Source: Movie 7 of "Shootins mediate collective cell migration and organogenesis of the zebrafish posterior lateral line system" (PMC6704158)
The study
The authors work on shootins, a family of cytoplasmic proteins whose founding member links moving actin filaments to adhesive substrates in nerve growth cones. They made zebrafish shootin1 and shootin3 mutants with CRISPR/Cas9 and examined the posterior lateral line primordium, a group of cells that in normal embryos travels along the trunk toward the tail and deposits clusters that become sensory organs (neuromasts).

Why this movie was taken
It is the double mutant (shootin1-/-;shootin3-/-) in a set with a wild-type control and each single mutant. The living embryo carries SAIGFF213A;UAS:GFP, which puts GFP (green) in the primordium; other parts also appear green, but the paper does not name them. Single panel, no printed labels, clock or scale bar; the orientation is not stated. Images were taken every 20 min from about 32 to 38 hours post-fertilization; some frames of the file are repeats.

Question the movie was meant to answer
How does the GFP-labelled primordium behave over these six hours in an embryo lacking both genes?

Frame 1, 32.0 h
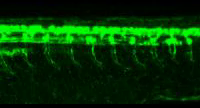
The lateral line primordium, a cohesive group of roughly a hundred cells, is partway along the flank at 32 h. Its GFP-labelled band lies below the spinal cord, about where the horizontal myoseptum should run. Its front overlaps a motor nerve and the path ahead holds no comparable cluster; its rear probably lies outside the field. The tail is probably on the side it faces, since the motor axons ahead tend to be shorter, as expected of younger segments.

The much brighter structure above is probably spinal cord, with segmental clusters of motor neurons sending axons ventrally into each myotome. These nerves give useful landmarks for judging progress.

In wild-type embryos, the primordium follows a stripe of Cxcl12a through Cxcr4b, while Ackr3b (Cxcr7b) in rear cells removes the chemokine and so makes a local gradient. Trailing cells form rosettes and are deposited as proneuromasts. Moving also requires grip: in growth cones, shootin1 couples actin retrograde flow to adhesion molecules, turning flow into traction. The double mutant asks whether primordium cells need such a clutch, and whether losing both genes slows, stalls or disorganises the group. The primordium has clearly formed and is held together without them, but one frame cannot show its speed.

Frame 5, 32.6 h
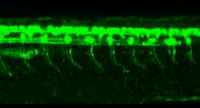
The primordium is migrating without shootin1 and shootin3: its front has left the motor nerve it overlapped and crossed about 0.6 segment, nearly reaching the next nerve. The nerves themselves barely shift, so this is true movement along the flank, and it supports the earlier reading of which way the tail lies. Progress is uneven: of the two 20-min steps in this interval, the first is about twice the second. In the wild-type control movie the primordium covers about 1.3 segments over the same interval in two nearly equal steps, so this mutant group starts slowly, though one embryo of each cannot give a cause.

The group stays continuous. Its thicker body now overlies the nerve it was only reaching before, while a narrower, fainter front extends ahead, probably leading cells reaching along the chemokine path. The group as a whole therefore still gets traction, so shootins are not absolutely required for movement. Integrin β1 and talin are needed for efficient migration of this primordium, and its highest stresses lie in the middle and rear rather than at the tip (PMC13286361), so that linkage is a likely substitute. No cluster has visibly been deposited, and the rear still appears to lie outside the field.

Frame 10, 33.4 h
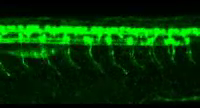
The primordium keeps migrating toward the presumed tail as one group, with its back end following its front. Its main body has advanced from one motor nerve to overlie the next, and its front lies beyond that nerve, about 0.7 segment further along. The second of the two 20-min steps is the larger, so the group is speeding up. It is still behind the wild-type control, whose primordium covers about 1.1 segments in the same interval.

The rear has now entered view, tapering into a faint strand, probably lateral line axons towed behind or stretched trailing cells. The primordium therefore spans about two segments, much like the wild-type group in its own movie. No deposited cluster is visible just behind it.

A bright patch at the tip is separated from the body by a dimmer stretch. These are probably leading cells still joined by weakly labelled neighbours, since they advance with the body. Cell–cell adhesion and traction thus persist without either shootin, but the shortfall against wild type leaves room for weaker grip, or simply for a younger embryo.

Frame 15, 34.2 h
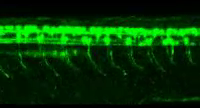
The primordium keeps migrating tailward, faster than before and with no sign of stalling without either shootin. Its front cells have gained about one full segment against the motor nerves, crossing the next nerve to lie midway to the one beyond. The gain is nearly half as much again as in the previous interval, and each interval holds two 20-min steps, so the group really has sped up. It is now closer to the wild-type control, which covers about 1.3 segments over the same interval, so loss of both genes does not hold the group at its slow starting pace.

The bright leading patch and the brighter cells behind it advance together with roughly the same spacing, supporting the view that the patch belongs to the group rather than having broken away.

The GFP-labelled body now looks longer and thinner, and a dim band trails from its rear. Trailing cells are probably lagging as the front pulls on, which in wild type precedes deposition of a proneuromast or a string of interneuromast cells. Towed lateral line axons could also form this band, and no rounded cluster has separated, so deposition is not yet shown.

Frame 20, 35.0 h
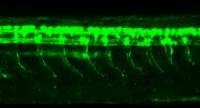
The primordium's leading cells keep migrating tailward at a steady pace without either shootin. The front patch and the brighter cells behind it both gain about one segment against the motor nerves, so those brighter cells now lie over the nerve that was still ahead. That equals the previous gain, against about 1.3 segments in the wild-type control over the same interval, so the group is not stalled but still somewhat behind. The gap between the two narrows only slightly, and dim signal still joins them, so the leaders are probably still attached.

The rear does not keep up. A thin labelled band stays beside nerves already passed, and the whole labelled stretch has lengthened by nearly a segment, with its thicker part now at the front. Trailing cells are probably slowing and being left behind as a chain, or lateral line axons are lengthening behind the group. No rounded proneuromast stands out, whereas the wild-type control has by now left a compact cluster behind.

Some motor axons reach slightly farther ventrally, so their growth cones may also be advancing, though focus could contribute.

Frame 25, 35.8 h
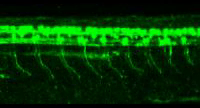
The primordium's leading cells still migrate tailward without either shootin, with no clear sign of slowing. Measured against the motor nerves, both the front patch and the body behind it gain a little under one segment in two 20-min steps; the wild-type control gains about 1.2 in the same interval. The body now spans the stretch from one nerve to the next, and the patch has just passed that second nerve.

The patch pulled slightly ahead as it crossed the nerve, then the body closed up behind it. This fits leading cells that extend and are rejoined by followers through cell–cell adhesion, although the nerve's own GFP makes the patch's outline uncertain at the crossing.

The rear signal has dimmed beside nerves already passed, leaving a thinner strand. Many trailing cells have probably moved on after lagging, leaving lateral line axons or a sparse cell chain. Focus or bleaching could add to the dimming. No rounded proneuromast stands out, so deposition remains unproven.

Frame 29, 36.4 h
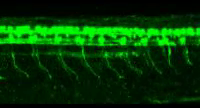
The primordium's leading cells migrate one further segment tailward without either shootin. The body moves up to span the next pair of motor nerves, and the front patch passes the nerve ahead to lie nearly midway to the following one. The advance comes in two similar steps of about half a segment, with no visible pause apart from what looks like a repeated frame. The wild-type control also gains about 1.1 segments in this interval, so here the mutant matches its pace. The deficit built up mainly at the start: from 32.0 h to now the mutant front has crossed about 5.4 segments against 7.2 in wild type.

The patch and body keep about the same spacing, which fits leaders and followers moving as a mechanically coupled group. The GFP-labelled body now looks grainier; rearranging cells, overlap with nerves or focus could each explain this, so it does not establish loosened cohesion.

A dim strand still links the body to segments already crossed, probably lateral line axons or sparse trailing cells. The wild type leaves a similar strand, so this alone is not a mutant feature. No rounded proneuromast is evident.

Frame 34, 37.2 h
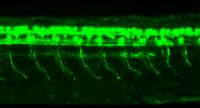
The primordium keeps migrating tailward without either shootin, its leaders and followers still moving together. The front patch crosses the next motor nerve and the body follows, each gaining about 0.8 segment. No movement shows in the first third of the interval, but the whole embryo is unchanged there too, so that is a repeated frame rather than a pause. The two real steps are about equal and give roughly 1.2 segments per hour if 20 min apart, about a quarter less than in the preceding interval, so the group may be slowing a little. The wild-type front has now left its field, so the control cannot say whether this is normal.

The body now resolves into bright clumps behind the patch. These could be rosettes or uneven GFP expression; single cells are not resolved.

Behind it, the dim band fades further between nerves already passed, which supports most trailing cells having moved on. It does not fade just past the fourth nerve, where a faint patch holds its brightness; a few trailing cells may be staying there. A small bright spot stays fixed to the fifth nerve as the body leaves. It is probably axon overlap or a stray cell, too small to call a proneuromast.

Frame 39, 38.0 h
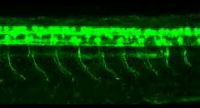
The primordium is still migrating tailward at 38 h, so it has not run out of traction without either shootin. Its leading patch advances about 0.7 segment onto the next motor nerve, and the body keeps pace behind it. Of the two real steps, separated by an apparent repeat, the last is about a quarter to a third smaller, a hint of slowing that one step cannot prove.

The body's separate clumps have blended into a smoother band, which weakens the idea that they were stable rosettes; focus or cell rearrangement may explain both appearances. Far behind, a faint elongated thickening brightened and then stayed fixed just past the fourth nerve while the band on its head side stayed dim. It is about as bright as the proneuromast-like cluster left in the wild-type control but only about half as thick, so it may be a thin group of deposited cells; bunched lateral line axons remain possible.

Over the whole movie, the group has crossed roughly seven segments, about 1.3 per hour if the 17 distinct images are 20 min apart. Neither shootin is therefore essential for collective migration here, probably because other actin–adhesion linkers suffice. By the same reckoning the wild-type control makes about 1.8 per hour, so this double mutant is slower, though one embryo of each does not settle how much is due to the genes.

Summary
The posterior lateral line primordium migrates along the flank as a coupled group. In wild type, Cxcl12a guides it through Cxcr4b, and rear cells make the gradient by clearing the chemokine through Ackr3b. Without shootin1 and shootin3 it still travels tailward throughout this movie. The spinal motor nerves, whose identity is inferred, serve as landmarks. At 32.0 h its front overlaps one nerve. It starts slowly, gaining only about 1.3 segments by 33.4 h, when the whole group is in view, spanning about two segments, with a bright leading patch ahead of the main body. It then speeds up to about one segment per interval. At 35.0 h the body has reached the fourth nerve, trailing a long thin band. At 36.4 h it spans the fifth and sixth, while the band behind is fading. At 38.0 h the front touches the eighth nerve after somewhat smaller final steps. The labelled body is then shorter, about 1.5 segments, and a faint thickening lies about two segments behind its rear. Leaders and followers stay together, so adhesion and traction persist, probably through other linkers; integrin β1 and talin are known to support this migration (PMC13286361).

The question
The double-mutant primordium migrates continuously and cohesively for about six hours, crossing roughly seven segments. The frames at 32.0, 33.4, 35.0, 36.4 and 38.0 h show this clearly. Neither shootin is therefore essential for movement at these stages.

It is slower than the wild-type control. Between 32.0 and 36.4 h the mutant front crosses about 5.4 segments and the wild-type front about 7.2, so the mutant covers about three quarters of the distance. This comparison does not depend on the clock, because the movies repeat images at nearly the same points. Most of the deficit arises before 33.4 h (1.3 against 2.4 segments); by 36.4 h the two advance at similar rates. The shootin1 single mutant crosses only about four wider segments in that time, although its tip is hard to trace, and the shootin3 mutant about 6.2. The result fits a moderate loss of grip. With one embryo per genotype, however, age, temperature or individual variation could contribute, and no force or actin flow is visible.

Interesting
1. A faint elongated thickening stays between the fourth and fifth nerves to 38.0 h, where the body lay at 35.0 h. The wild type and the shootin3 mutant each leave a compact, rounded cluster, and this one is as bright as the wild-type cluster but about half as thick. It could be a thin proneuromast or interneuromast chain. Confidence is moderate that something is left behind and low that it is abnormal, as bunched lateral line axons could look similar. Membrane-labelled cldnb:GFP and counts of later neuromasts would test it.

2. A bright patch leads a dimmer stretch from 33.4 to 36.4 h, but the band is smoother at 38.0 h. It could mark stretched leader–follower contacts or merely uneven Gal4 expression. The shootin1 mutant also shows a bright front separated from its rear, and the wild-type group is more even until about 35 h. Confidence is low. Higher-resolution membrane and cadherin imaging would tell.

3. The presumed motor axons extend ventrally by roughly half their initial visible length between 32.0 and 38.0 h, so growth cones can advance without either shootin. In the wild-type control the matching axons already reach that far ventrally at 32 h and hardly extend. The double mutant's axons are therefore either delayed or belong to a slightly younger embryo, which could also explain its slow start. Confidence is fairly high for elongation and low for the cause. Axon lengths scaled to myotome height in many stage-matched siblings would separate the two.

